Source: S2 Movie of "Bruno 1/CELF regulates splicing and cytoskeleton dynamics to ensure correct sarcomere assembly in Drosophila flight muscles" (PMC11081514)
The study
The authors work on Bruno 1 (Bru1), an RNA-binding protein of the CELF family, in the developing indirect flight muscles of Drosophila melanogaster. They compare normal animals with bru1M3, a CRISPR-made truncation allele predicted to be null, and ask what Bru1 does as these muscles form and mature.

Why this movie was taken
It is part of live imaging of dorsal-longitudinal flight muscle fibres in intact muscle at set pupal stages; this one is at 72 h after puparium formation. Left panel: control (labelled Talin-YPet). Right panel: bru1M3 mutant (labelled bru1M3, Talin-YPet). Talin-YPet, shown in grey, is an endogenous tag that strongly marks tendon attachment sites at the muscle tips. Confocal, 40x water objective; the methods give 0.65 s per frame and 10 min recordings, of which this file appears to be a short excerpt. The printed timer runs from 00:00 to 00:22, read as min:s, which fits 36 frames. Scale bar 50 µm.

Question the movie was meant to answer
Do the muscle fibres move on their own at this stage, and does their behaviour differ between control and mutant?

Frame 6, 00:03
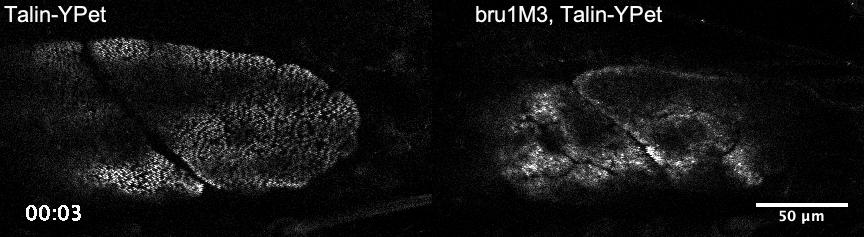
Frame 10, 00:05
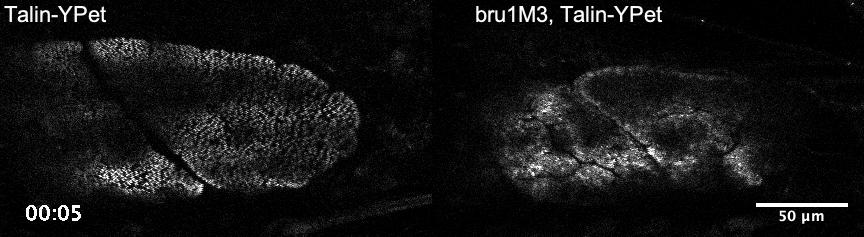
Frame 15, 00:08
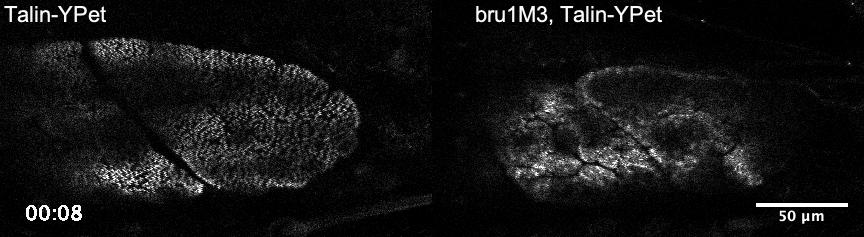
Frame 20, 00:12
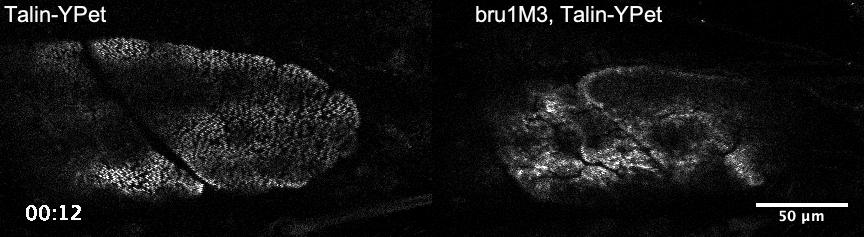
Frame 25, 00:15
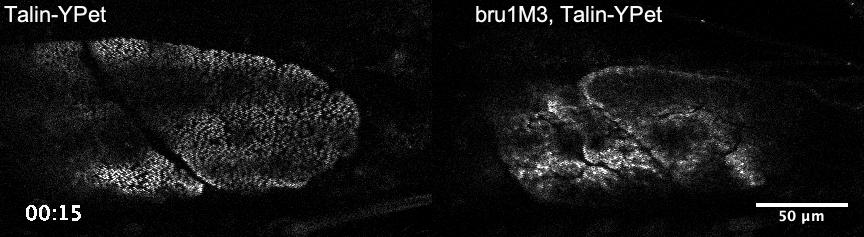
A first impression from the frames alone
At an age when the control is still, the mutant attachment site makes one large, one-way movement. Seen: the Talin-marked lobes travel about 7-9 µm toward the neighbouring fibre, with a start near 00:03, fastest movement at 00:04-00:05, then steady slowing and no return by 00:22. Small background marks and the control stay put. Known: normal flight muscle twitches near 48 h APF and is quiet by 72 h, and twitches are brief and largely reversible. Inferred: a contraction that starts slowly and does not relax (a contracture) is the likeliest cause. It would differ in kind from simple persistence of the earlier twitching. Excess contractility is a reported feature of flight muscle lacking Bru1, so the general direction is expected, but the slow, held form is not explained by the background.

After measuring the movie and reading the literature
Mutant flight muscle moves slowly without returning
In one developing fly muscle fibre lacking Bruno 1, filmed at an age when the control fibre is still, the tip makes one slow movement of about 7-9 µm and does not return within 22 seconds, an event the source paper itself reports, counts and illustrates.

What could not be tested comes first. These files show no sarcomeres, calcium or force, and only 22 s of a 10 min recording. So neither active shortening nor permanent failure to relax can be demonstrated here, and the movie holds one mutant and one control.

Normal flight muscle fibres twitch as their sarcomeres are built and are quiet by 72 h after puparium formation. In this movie the control is quiet: its patches move 0.1 µm or less. In the mutant, the lobes left of the diagonal cleft stay nearly still for two seconds, move right at up to 1.36 µm/s, slow, and stop near 22 s after 7.0-8.6 µm. No lobe turns back by more than 0.09 µm. The tracker recovered a planted shift of the same size, and reported a return when one was planted. Tracking backwards gave the same distances. A rigid shift with rotation leaves up to 4.2 µm unexplained, so the tissue deforms. Against a simple picture, the right side of the field creeps by 0.6-1.6 µm, the neighbour's lip moves 2.2 µm, and structures cross the focal plane.

The best explanation is a slow active contraction without re-extension during the clip. Passive pulling by an unseen fibre, or tearing, remains possible at about one in nine. 'Contracture' is a name for what is seen, not a measured state.

Does it differ in kind from the early twitch? At 48 h, 4 of 4 fibres, including the one mutant, start fast, so the slow onset is distinct in this small set. Lack of return is less distinct. The 48 h mutant twitch keeps 50-72% of its displacement eight frames after its peak, more than the single and double controls (0-27%). But its jump is larger, its tip changes focus, it is still returning when the clip ends, and one control also ends 32% displaced. I treat a shared relaxation defect as a weak lead.

The finding is the published one. The paper reports slow twitches in 17 of 89 mutant fibres and none in control, lasting 16 s and not efficiently re-extending, and cites this movie. The other 72 mutant fibres did not do this. Fig 2L shows what is evidently this same event, so it adds no replicate; Fig 2N counts the class and S12 Fig tabulates it. The nearest other paper I opened found that muscle with reduced Salm also keeps contracting at 72 h, but with frequent uncoordinated twitches. What remains as new is a displacement and velocity curve for one fibre.

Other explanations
1. Passive displacement by another fibre contracting out of view, or by local tearing: about 0.11. For: the neighbour's lip moves 2.2 µm, and mutant fibres tear in adults. Against: largest motion is in the lobed fibre, and the paper finds fibres attached at 90 h. It is not excluded, as no sarcomeres are seen. 2. Stage, pupa or focus drift as sole cause: about 0.03. Against: rigid-fit residual up to 4.2 µm, abrupt onset. It may explain the late right-side creep. 3. Tracking artefact or missed fast twitch: about 0.01. Against: planted-shift and reverse tests passed; the first 2 s are nearly still.

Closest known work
PMC11081514 (opened): the same event. Left as new: only a displacement and velocity curve for one fibre. PMC6005683 (opened at keyword passages) is the nearest other paper: wild-type twitches peak at 48 h and are undetected at 72 h with Talin-YPet; salm RNAi fibres still contract at 72 h. Same: failure to fall silent. Differs: frequent, uncoordinated twitches of separate bundles, not described in those passages as slow and held. PMC8742874 (opened at keyword passages): Rbfox1 hypercontraction judged from short sarcomeres and fibre loss, no live twitches in those passages. PMC5633399 and PMC3610608: not opened, abstract openings only.

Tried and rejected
Duplicated or spliced frames (none); intensity change as cause (mutant-region mean varies by roughly 10%); whole-field drift or rotation (rejected by rigid fit); tracker unable to report a return (rejected by planted return). My first draft gave only the single and triple control twitches as returning cleanly; the control double does not fully return either, so I lowered the novel case.

